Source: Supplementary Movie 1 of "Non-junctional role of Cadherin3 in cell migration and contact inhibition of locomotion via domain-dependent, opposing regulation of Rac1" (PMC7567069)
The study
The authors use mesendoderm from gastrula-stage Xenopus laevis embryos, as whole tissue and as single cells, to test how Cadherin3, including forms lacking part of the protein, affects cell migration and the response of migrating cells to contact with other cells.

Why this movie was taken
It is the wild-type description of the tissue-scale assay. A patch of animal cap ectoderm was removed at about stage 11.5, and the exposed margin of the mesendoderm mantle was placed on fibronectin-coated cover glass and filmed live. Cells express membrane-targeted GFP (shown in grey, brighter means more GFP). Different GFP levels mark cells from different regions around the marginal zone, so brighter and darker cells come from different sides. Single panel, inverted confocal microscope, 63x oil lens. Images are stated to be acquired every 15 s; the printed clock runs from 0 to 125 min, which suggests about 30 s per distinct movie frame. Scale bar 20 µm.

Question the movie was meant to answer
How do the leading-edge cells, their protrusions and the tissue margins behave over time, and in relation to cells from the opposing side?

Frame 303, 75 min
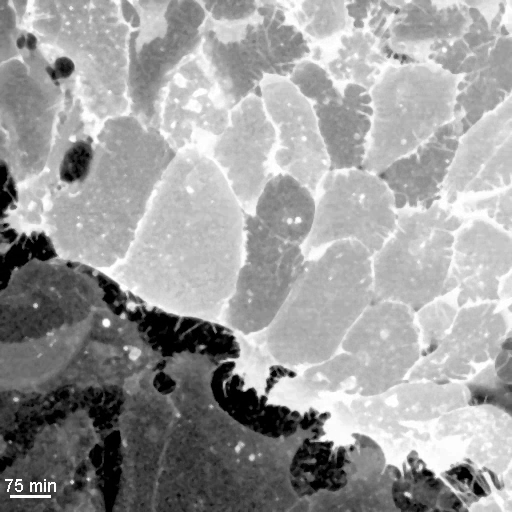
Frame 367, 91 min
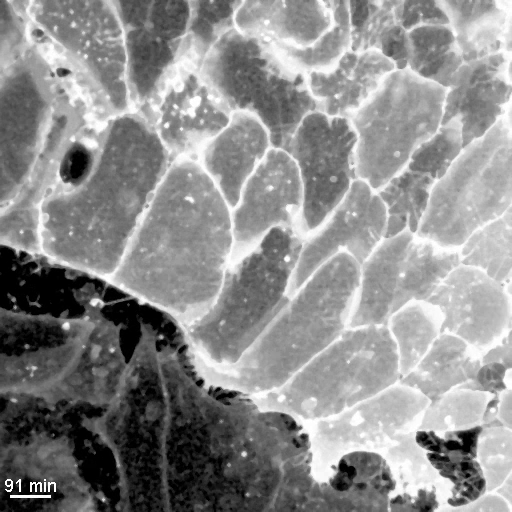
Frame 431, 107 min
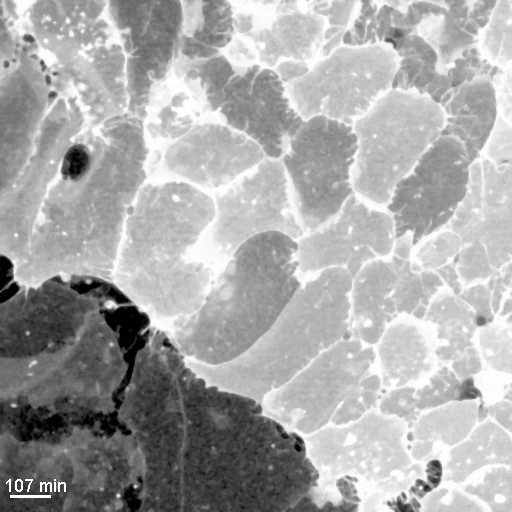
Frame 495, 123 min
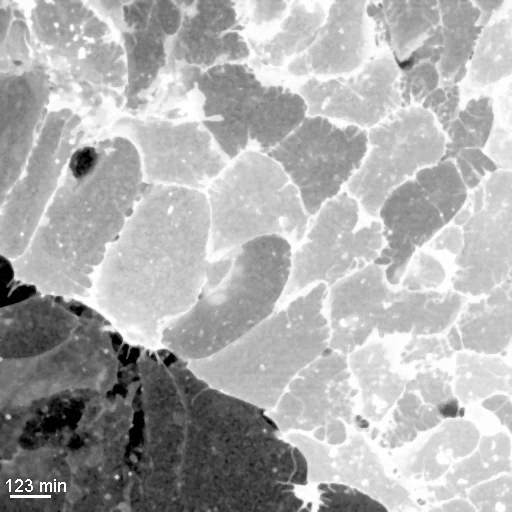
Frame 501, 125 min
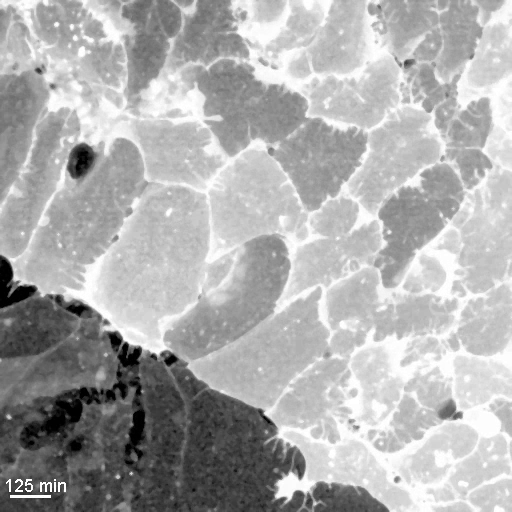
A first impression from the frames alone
Ladder of membrane threads across the peeled boundary is brighter than the recoiling cell. Seen: at about 110 min a row of roughly parallel threads spans the opening, anchored along the scalloped high-GFP margin, and the threads look brighter than the low-GFP cell that retracts. The opening recloses over them within minutes. Inference: at least some threads may be drawn from high-GFP membrane held by the low-GFP side or the glass, which would mean discrete strong attachment points and possibly membrane left on or transferred to the opposing cell. A spaced ladder also suggests that adhesion had formed as spots rather than as a continuous seam.

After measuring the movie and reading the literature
Threads at reopened boundary look like retraction fibres
When two touching embryonic cell sheets briefly pull apart, a row of thin membrane threads spans the gap; the threads start out no brighter than the dim retreating cell, so they are most likely its own retraction fibres and give no good evidence of membrane taken from the bright cell.

After the two margins of the mesendoderm mantle have met, a stretch of their boundary springs open at about 109 min and closes again some five minutes later. The row of threads across it is real, as one event. Frames are distinct and about 15 s apart; nearby boundary and cell intensities are steady, so this is neither drift nor a splice.

What could not be tested comes first. There is one colour, no adhesion marker and no depth, so which cell owns each thread, and what holds its ends, is inferred.

The sequence differs from the first description because both sides withdraw. The high-GFP margin creeps back from about frame 432 and loses about a quarter of its area in the box between frames 437 and 438. Dim membrane occupies that ground for one frame, then the hole opens, from 6 to 344 pixels. In this movie 26 of 27 abrupt opening patches after frame 250 arose on ground at the dim level, though several belong to one event and some are free edges. The order, bright side first, was seen once only.

The threads begin at the brightness of the dim cell, 61 against 62, reach the level of that cell's own rim (86-88) by frame 443, and exceed it later as they thicken and the gap refills. They are equally bright over ground once held by either cell, and no bright streaks lay there beforehand. This favours retraction fibres of the dim cell.

Some measurements point the other way. Ground freed by the bright cell measured 101 at frame 438, above the neighbouring dim rim (81-87). The leftmost two threads start at 123-146, although they lie mainly over the cell. Threads (66-71) fall between known dim fibres (50-59) and fibres beside the bright margin (76-89), and they brighten faster than one set of dim fibres. A contribution from bright membrane is therefore not excluded.

Some streaks stay visible after reclosure, but one clearly joins the bright margin; overlap would look the same, so transfer is not shown. Spacing near 4 µm does not show that adhesion formed as spots.

Thread-spanned gaps also appear in Movie 3. The source reports and illustrates transient lamellipodial retraction on contact, but I found no mention of threads. Mutual retraction, taut fibres and reattachment are described at the Xenopus ectoderm-mesoderm boundary in PMC3046958. This is most likely an ordinary retraction-fibre event in a new place.

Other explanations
1. Some threads are high-GFP membrane, or bright protrusions grow along dim fibres: about 20%. For: threads meet the bright margin, brighten, the leftmost pair starts at 123-146, ground at f438 is 101. Against: birth brightness, no bright-end gradient, no pre-existing streaks. Brightness ranges of bright and dim fibres overlap, so intensity cannot exclude it.
2. Membrane transferred to the opposing cell: about 5%. For: one streak stays visible for minutes after reclosure. Against: it still joins the bright margin at f468; overlap gives the same image.
3. Adhesion formed as discrete cell-cell spots: cannot tell. Spaced fibres also form when a continuous lamella retracts on fibronectin; too few threads for a regularity test, and no adhesion marker.
4. Drift, splice, focus or saturation: rejected. Neighbouring margin static, dim cell 62-71 and bright cell 180-186 throughout, no repeated frames, threads unsaturated. Black level is clipped and gamma unknown, so ratios are relative only.

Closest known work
Nearest: PMC3046958 (Rohani 2011; opened, passages). Xenopus ectoderm-mesoderm boundary with membrane GFP: both sides retract from close contact, taut retraction fibres span the gap, cells then reattach in cycles. Same: organism, mutual retraction, fibres, reattachment. Differs: ectoderm against mesoderm with ephrin/Eph. Left as new: only the same behaviour where two mesendoderm margins meet, one event.
PMC7567069 (source; opened, passages): same preparation; retraction reported, threads not.
PMC5988567 (opened, passages): tension builds across neural crest contacts before separation; nothing on threads in the passages returned.
PMC4398973 (not opened, abstract): hemocyte actin networks couple at contact before repulsion.
PMC9023195 and PMC11081009 (not opened, abstracts): retraction fibres are left by retracting cells or protrusions, and migrasomes formed on them can be taken up by other cells.

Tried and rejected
Thread brightness as an identity test: not decisive, since dim and bright fibres overlap. A first bright-fibre measure mixed in substrate meshwork (median 64-69) and was redone near the margin. Pre-existing streaks: none. Bright-end gradient: none. Dim-fibre brightening control gave conflicting answers: 54 to 74 over f72-86 in one region, roughly 38-55 without steady rise in another. Streak contrast after reclosure rose 16-20 to 30-36 but the margin enters the window, so only suggestive. Regular spacing: too few threads. Movie 7: unsuitable. Drift, duplicate frames, saturation: rejected.

